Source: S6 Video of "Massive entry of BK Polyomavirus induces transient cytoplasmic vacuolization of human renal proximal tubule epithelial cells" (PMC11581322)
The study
The authors infect cultured primary human renal proximal tubule epithelial cells (RPTECs) with BKPyV and ask whether the virus causes cytoplasmic vacuoles, and what part, if any, these play in the viral replication cycle.

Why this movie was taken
It compares infected cultures with and without an antibody against the viral capsid protein Vp1 that neutralizes virus outside cells. Both were infected at a low dose (MOI 0.1). Left window ("nAbs"): antibody added at 24 hours post-infection (hpi), before filming began. Right window ("No nAbs"): no antibody. Grey is oblique-contrast widefield light microscopy; green is CellTox Green, a DNA stain that cannot cross intact membranes and so marks dead or damaged cells. Live cells at 37°C, 20x objective, one image every 30 min from 52 to 82 hpi; clock printed in hpi. Scale bar 50 µm. The paper does not explain the rows of black dots.

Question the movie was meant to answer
Do cytoplasmic vacuoles appear in these infected cultures, when and in which cells, and does the antibody make any difference?

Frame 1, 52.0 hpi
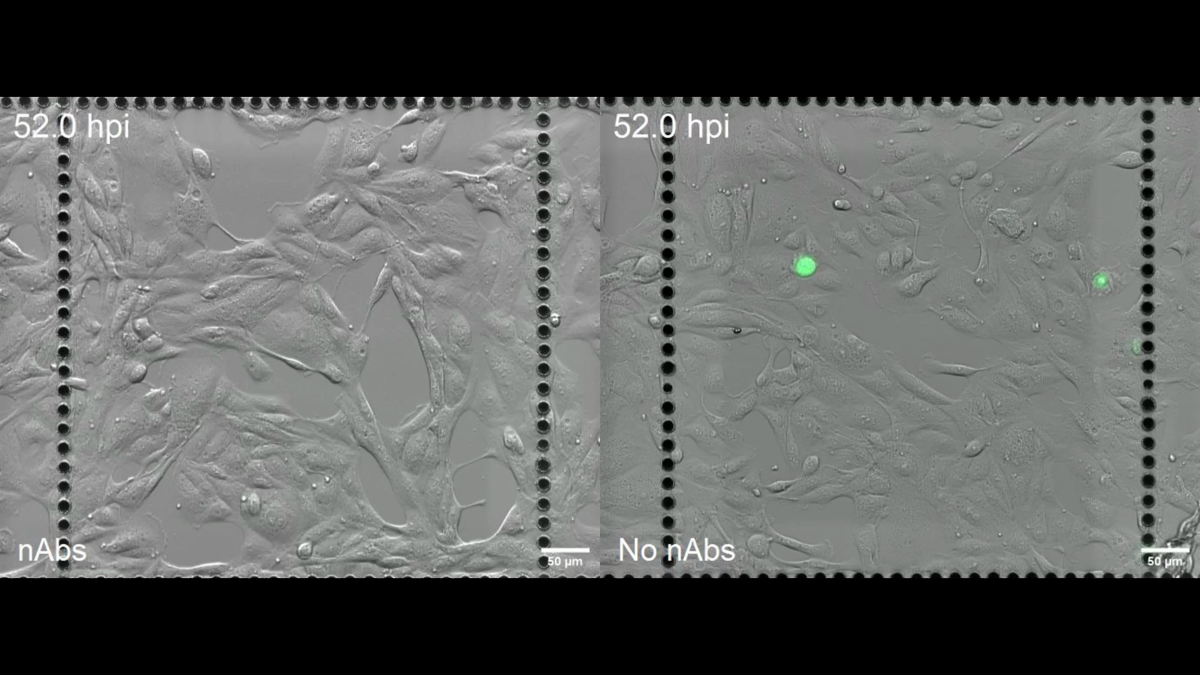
These primary proximal tubule epithelial cells come from the kidney tissue in which BKPyV persists and replicates. From other work, the non-enveloped virus uses Vp1 to bind sialylated gangliosides, is endocytosed and passes through the ER to the nucleus. There early T antigens drive viral DNA replication, then Vp1 is made and virions assemble, with progeny typically leaving from about two days, largely as cells die. At MOI 0.1 most cells probably escaped the inoculum. Antibody added at 24 hpi should spare infections already under way but keep released virions from infecting new cells, so the comparison asks whether vacuoles come from replication within a cell or from extracellular virus reaching it. In one study, antibodies neutralized BKPyV after attachment and endocytosis rather than by blocking binding (PMC7158717), so neutralized virus might still touch cells.

At 52 hpi, both cultures are mostly intact, spread epithelial cells in an incomplete monolayer, and neither shows cells filled with large, clear vacuoles. Some cells without antibody have granular or finely vesicular cytoplasm around the nucleus, which could be ordinary endosomes and lysosomes or an early change. A few cells there have already lost membrane integrity and admit CellTox Green to their DNA, while none clearly do with antibody. These deaths could mark the first lytic release, but so few cells could equally be background death, and nothing here identifies which cells are infected.

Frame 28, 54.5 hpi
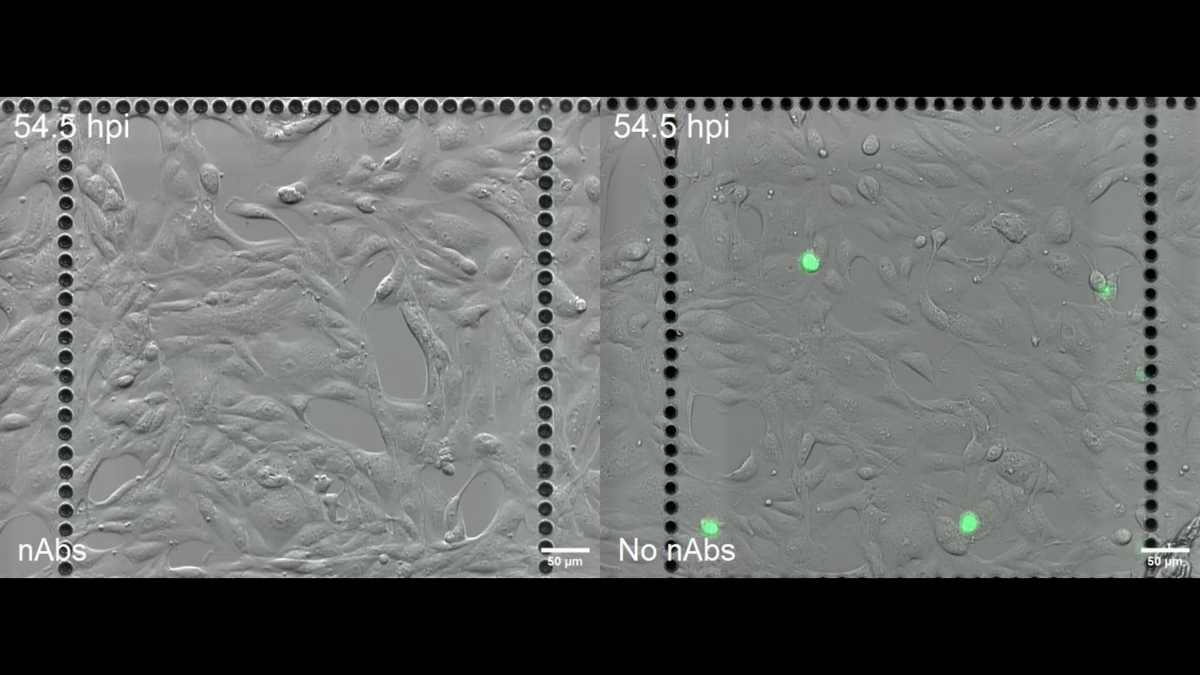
Without antibody, two more cells lose membrane integrity, their large nuclei taking up CellTox Green where none showed before: one between 52.5 and 53.0 hpi, the other between 54.0 and 54.5 hpi. Each stains brightly within one 30-minute step, so the membrane fails abruptly, and I see no clear swelling or vacuolation beforehand. The first nucleus is oval, roughly 15 by 20 µm, and does not shrink at once, which fits sudden leakage better than apoptotic condensation. If BKPyV killed these cells, they were probably infected by the original inoculum, because progeny released around two days would hardly have completed another cycle. Antibody added at 24 hpi should not prevent such first-round deaths, so the absence of clear CellTox uptake in that culture may be chance in a small field.

Living cells in both cultures stay motile, retracting, respreading and migrating into gaps; with antibody, several gaps narrow while others open or change shape. This healthy epithelial behaviour argues against widespread cytopathic damage. Large, clear vacuoles are still absent from both cultures, so the antibody's effect on them cannot yet be judged.

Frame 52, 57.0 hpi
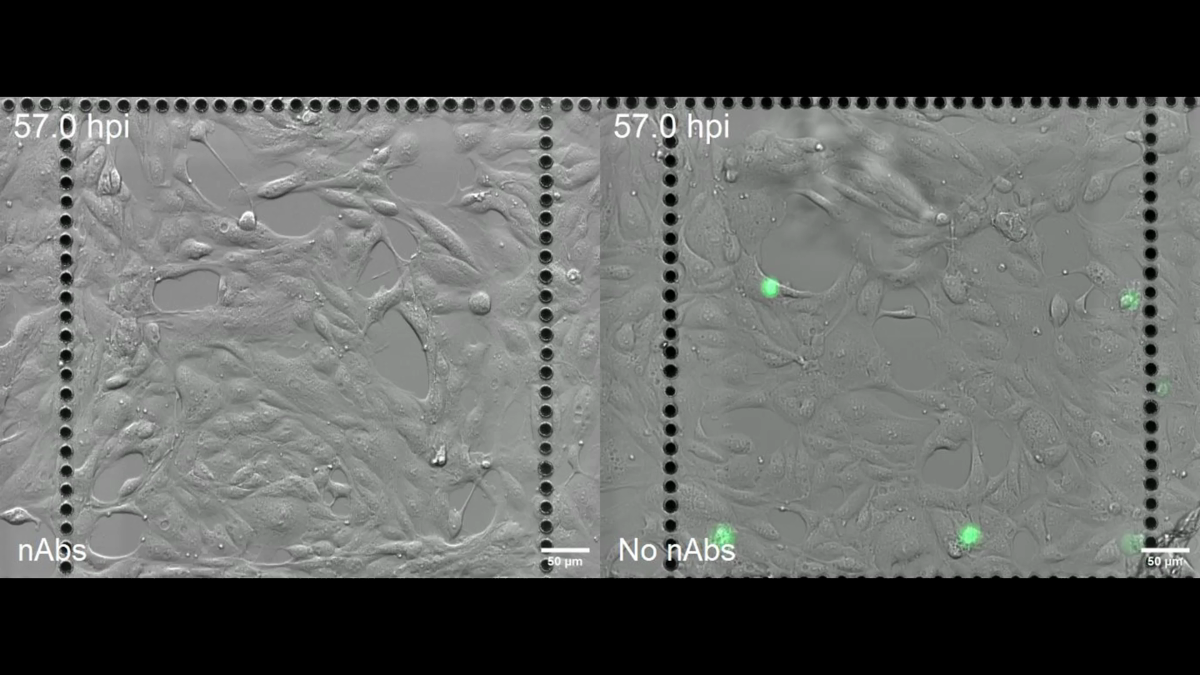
Vacuoles begin to appear without antibody beside a dead cell near the lower edge. From 56.5 hpi, sharp, dark-edged vesicles lie between the nucleus that stained at 53.0 and a living cell contracting against it. They could belong to that neighbour or to the corpse, and this is about 3.5 hours after the membrane failed, so virus shed locally is a possible trigger but not a demonstrated one.

Other cells there are still dividing while their monolayer comes apart. A rounded pair, probably new daughters, appears at 55.0 hpi and has respread or moved away by 55.5; another appears lower in the culture at 56.0. In other work, BKPyV T antigen drives cells into S phase and late infection holds them in a G2-like state, so these dividing cells are probably uninfected or early in infection. From 55.5, cells retract around a widening gap, and by 56.5 part of the sheet blurs, probably because contractile tension peels it off the substrate. No new CellTox-positive cell clearly appears there, so it is not evidence of lysis.

With antibody, one cell near a gap breaks into bleb-like clusters around 55.0 and then shrinks without taking up dye. This suggests apoptosis with its membrane still sealed, so lack of CellTox does not mean no death. That culture shows no comparable vesicles.

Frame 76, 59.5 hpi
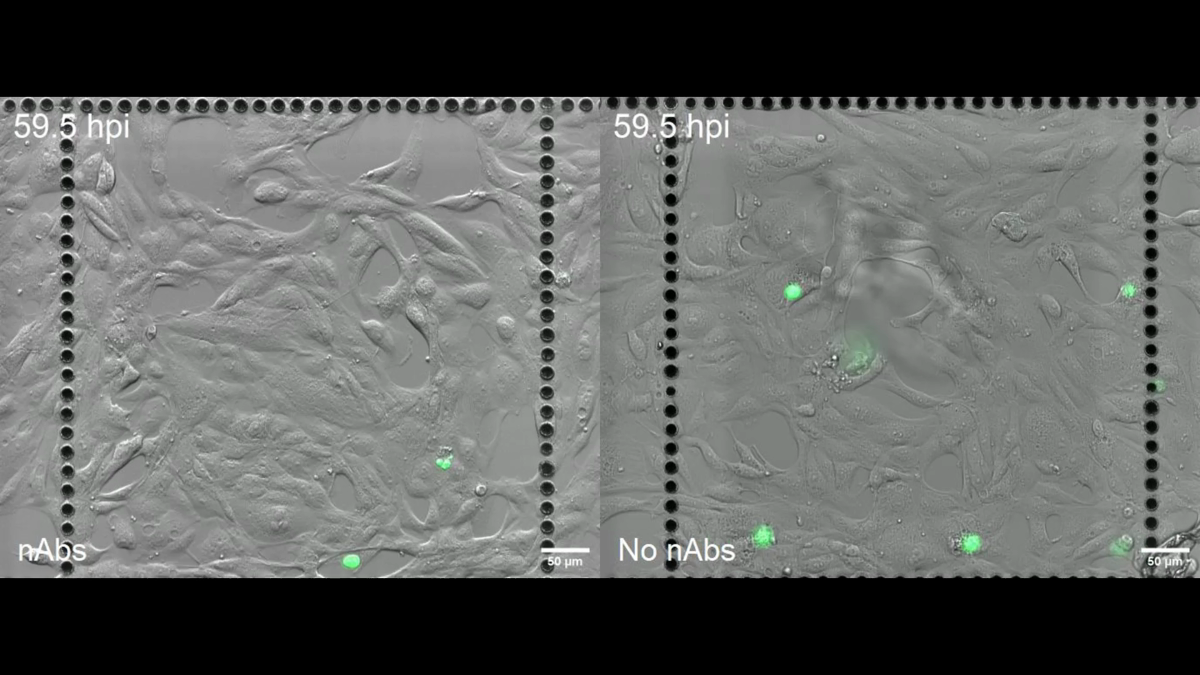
Vacuoles enlarge and multiply without antibody. Beside the dead nucleus near the lower edge they are crowded and sharply outlined by 58.0–59.5 hpi, and similar vesicles lie by the dead cell near the lower left by 58.0. By 59.5, a flat cell touching the upper-left corpse also holds many small vesicles while staying spread. Vacuolation next to dead cells fits locally released virus, but uptake of debris, late replication or, where no separate nucleus shows, the corpse's own cytoplasm remain possible.

Cells now die in both cultures, by more than one route. Beside the peeling sheet without antibody, a shrunken cell scatters dye-free blebs by 58.0. At 58.5 a broad, dim CellTox-filled sphere about 30 µm across appears where a flat cell with a large nucleus lay, and many blebs beside it stay dye-free. These are probably two deaths, apoptotic fragmentation next to an abrupt leak, although the scattered blebs cover the flat cell just before it stains.

With antibody, the cell that blebbed around 55.0 becomes CellTox-positive by 57.5 with its DNA in pieces, supporting apoptosis followed about three hours later by secondary necrosis. Another stains as one compact nucleus by 59.5. The earlier lack of staining there was therefore probably chance or timing. Antibody does not prevent these deaths, as expected for first-round infection or background loss. A rounded pair at 59.0 without antibody, gone by 59.5, again suggests division.

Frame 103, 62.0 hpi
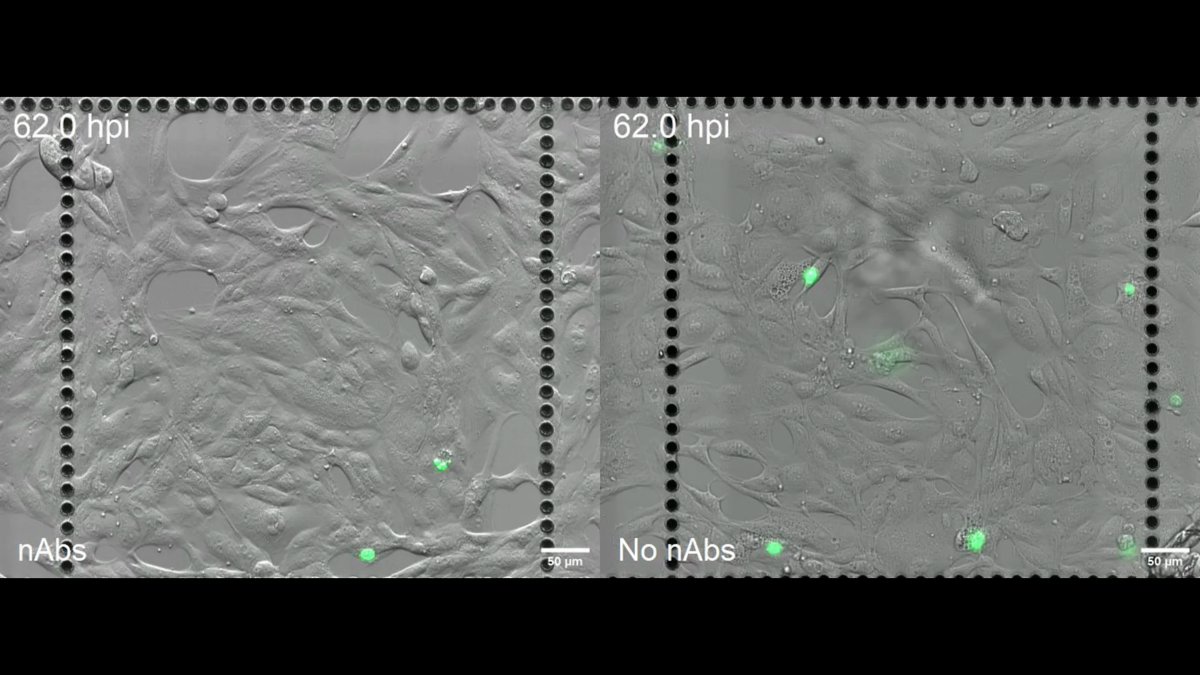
Without antibody, a living cell fills with vacuoles, and here their owner is clear. The flat cell touching the upper-left corpse goes from small vesicles to foam by 60.5–61.0 hpi, and by 62.0 its vacuoles are larger, some several micrometres across. By 62.5 its own oval nucleus begins to stand clear of the CellTox-filled one and excludes the dye. Vacuoles therefore enlarge within about two hours in an intact neighbour, unlike surface blebbing. In SV40-infected monkey cells, released virus binding the ganglioside GM1 triggers such vacuoles within four hours (PMC4807364). There, however, wild-type BK pseudovirus, which uses other gangliosides, did not vacuolate monkey cells, so the parallel is only suggestive. Late replication in the cell itself, or uptake of debris, could look the same.

Foam also persists beside the dead cell near the lower edge and by the one at the lower left, so three sites now pair vacuoles with corpses. With antibody I see no comparable cell. Cells there close a central gap, and a rounded pair at 62.0 suggests division. Without antibody, another cell admits CellTox by 60.5, a probable dividing pair comes and goes, and the peeled sheet's edge pulls into strands, consistent with continuing tension.

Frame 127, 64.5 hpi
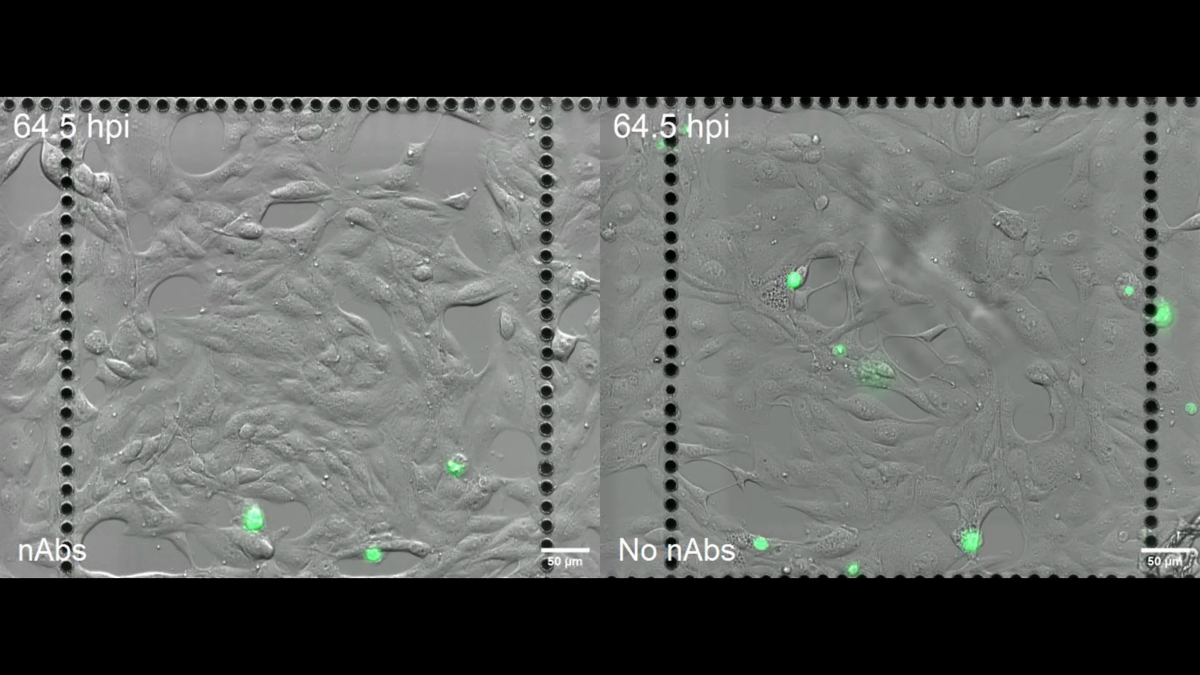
With antibody, a cell dies quickly, and its nucleus is clearly part of the picture. At 62.0 hpi it is broadly spread with a large, rounded nucleus. It starts to retract by 62.5, opening a gap, and by 63.0 is drawn into a contracted body with thin arms still attached. By 63.5 its membrane has failed, and CellTox fills a large, unfragmented nucleus. I see no vacuoles first. BKPyV enlarges nuclei late in replication, so this is probably lytic death from first-round infection, which antibody added at 24 hpi would not stop. If so, lysis does not require vacuolation, and its neighbours now test whether neutralized progeny can cause it. None has vacuolated yet, but only an hour has passed.

Without antibody, the vacuolated cell by the upper-left corpse keeps its own sealed nucleus for another 2.5 hours while its vacuoles become more distinct, so vacuolation is not rapidly lethal. Foam beside the lower-edge corpse persists too. Among the scattered blebs by the peeling sheet, one small body admits CellTox by 62.5–63.0, about 4.5 hours after fragmentation, as late secondary necrosis of an apoptotic cell would. Nuclei also stain near the lower edge by 63.5 and, large and bright, by the right-hand dot row at 64.0. A rounded cell beside the dim dead one appears at 63.5 and is gone by 64.5, possibly a division.

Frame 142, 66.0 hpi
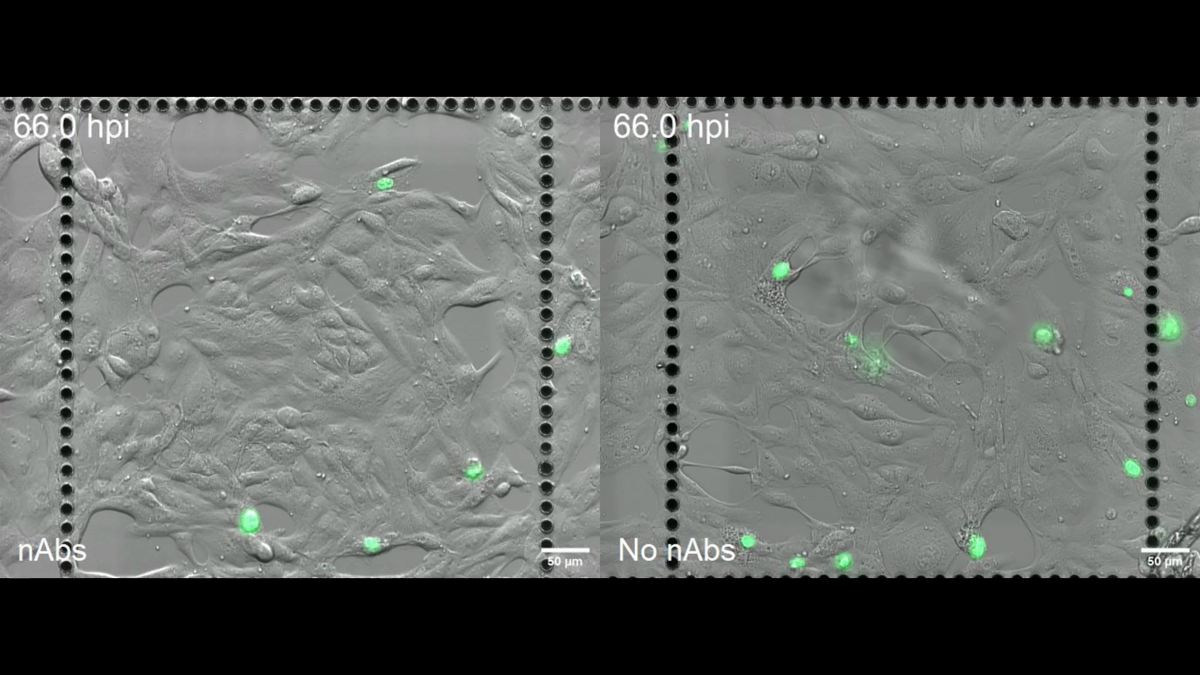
Membrane failure is picking up in both cultures. Without antibody, two deaths take different routes. A broadly spread cell above the right-hand gap rounds up and blebs by 65.0 hpi, its large nucleus already bright with CellTox, so retraction and leakage occur within one 30-minute step. Lower down, another cell admits dye while still spread: its large oval nucleus is dim at 65.0 and about twice as bright by 65.5, with little change in size. That order favours lytic necrosis over apoptosis, probably late infection. Surviving cells spread over the old gap.

With antibody, one cell near the margin stains by 65.0 and another, with a lobed nucleus, by 65.5; neither is clearly vacuolated beforehand. Neighbours of the cell lysed at 63.5 also remain free of large vacuoles after 2.5 hours, weakly supporting neutralization.

The vacuolated cell without antibody contracts but still excludes dye. Foam also remains beside the dye-filled nucleus near the lower edge, where it has now lasted over nine hours; there it could belong to a neighbour or to the corpse itself. Brief rounded pairs in both cultures suggest continuing division.

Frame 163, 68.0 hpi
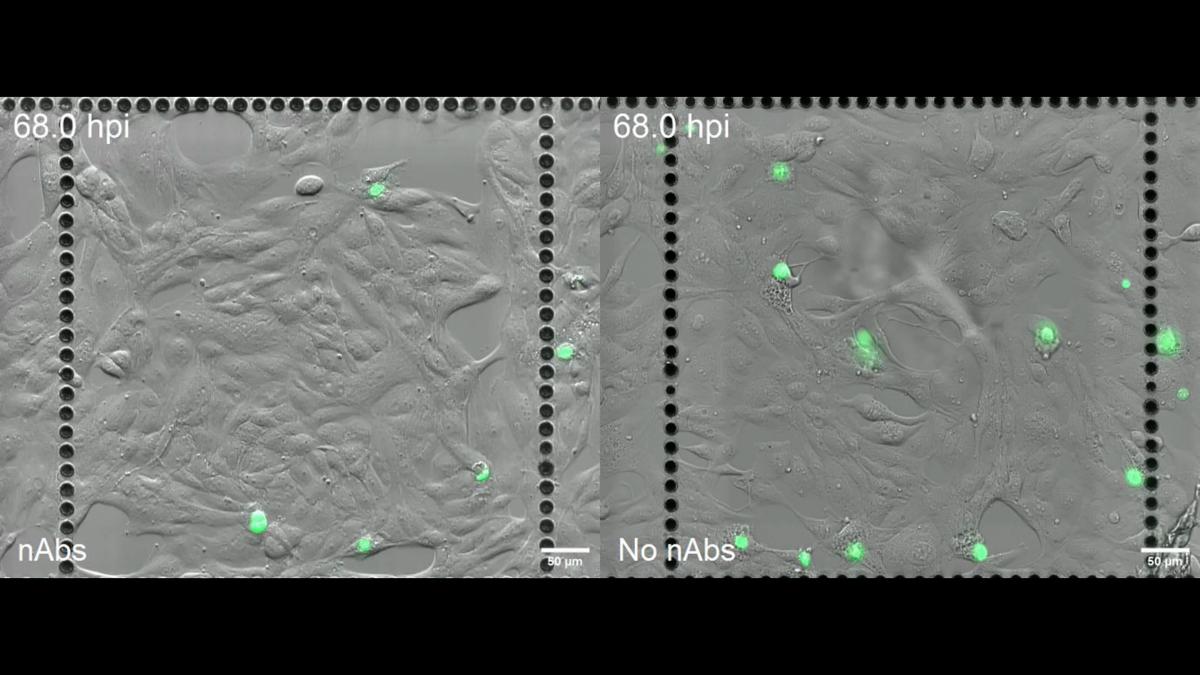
Without antibody, vacuolation deepens in a living cell. The foam-like cell beside the peeling sheet now holds sharply outlined, crowded vacuoles and still excludes CellTox, about seven hours after the foam formed. Its membrane survives sustained swelling, which fits expanding endosomes or lysosomes better than lysis. Near the lower edge, foamy cytoplasm again lies beside at least two dye-filled nuclei. At one, the corpse's nucleus now sits slightly apart from the foam, making a neighbouring cell more likely than the corpse itself. Repeated pairing with dead cells suits local transfer of released virus, although engulfed debris remains possible.

Another cell there dies, its nucleus dim at 67.0 hpi and by 67.5 more than a third smaller and brighter, so its chromatin condenses after the membrane leaks. The detached sheet contracts into a thick, taut strand.

With antibody, I see no clear new death within the dot-bordered area, where one cell rounds up by 68.0, probably for mitosis. No clearly foamy cell appears there either, but coarse granules beside a corpse outside the dot row could be early vacuoles or debris.

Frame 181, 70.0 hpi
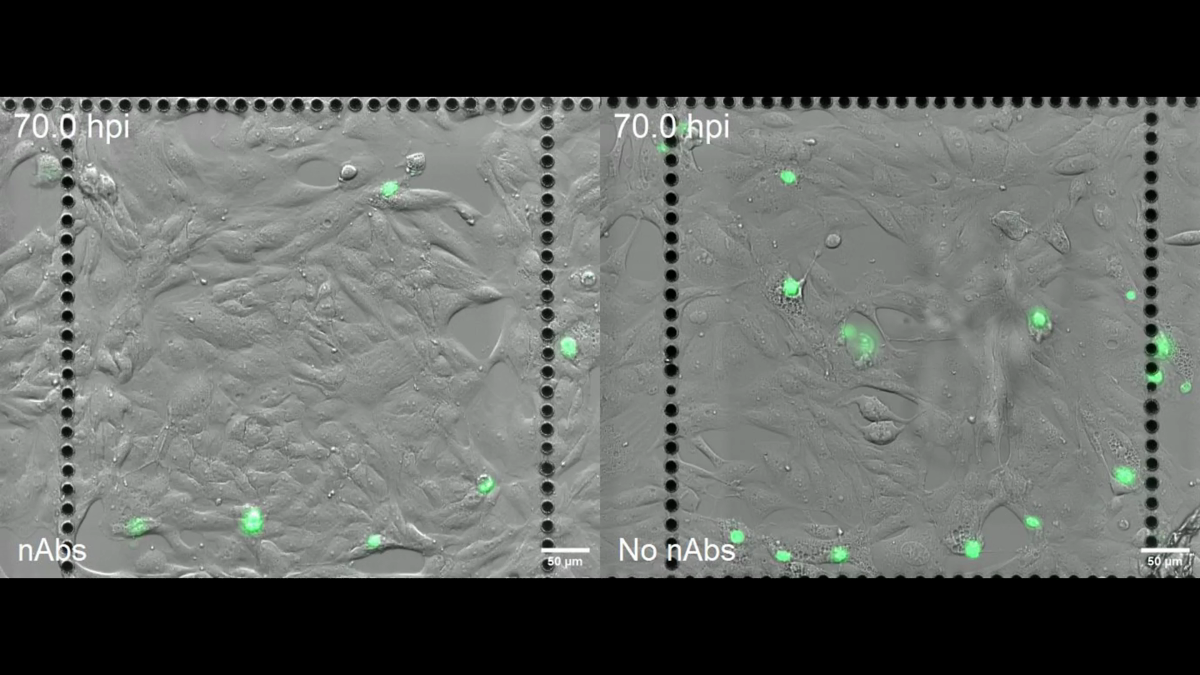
Without antibody, foamy cells continue to cluster beside dead ones, and the vacuolated cell by the peeling sheet still excludes CellTox after about nine hours. It now draws in around the corpse, probably through loss of adhesion or lingering contact between the two, so membrane integrity does not mean it is healthy. Past the right-hand dot row, vesicles beside the large nucleus that stained at 64.0 become clear foam by 69.0–70.0 hpi, and another nucleus stains there by 70.0. Such repeated pairing fits local virus release, though late replication or debris uptake could also produce it.

A nucleus near the lower gap stains by 68.5. A living cell joined to the upper-left corpse by a thin tether rounds into a dye-free ball by 70.0, either for mitosis or because it loses adhesion. The peeled sheet recoils, leaving thin strands.

With antibody, a cell near the lower edge admits dye by 69.0, and a granular cell outside the left dot row stains faintly by 70.0. Deaths thus continue, still without a clearly foamy neighbour. The upper rounded cell shows no clear daughters after two hours, weakening my mitosis reading; delayed mitosis or detachment is possible.

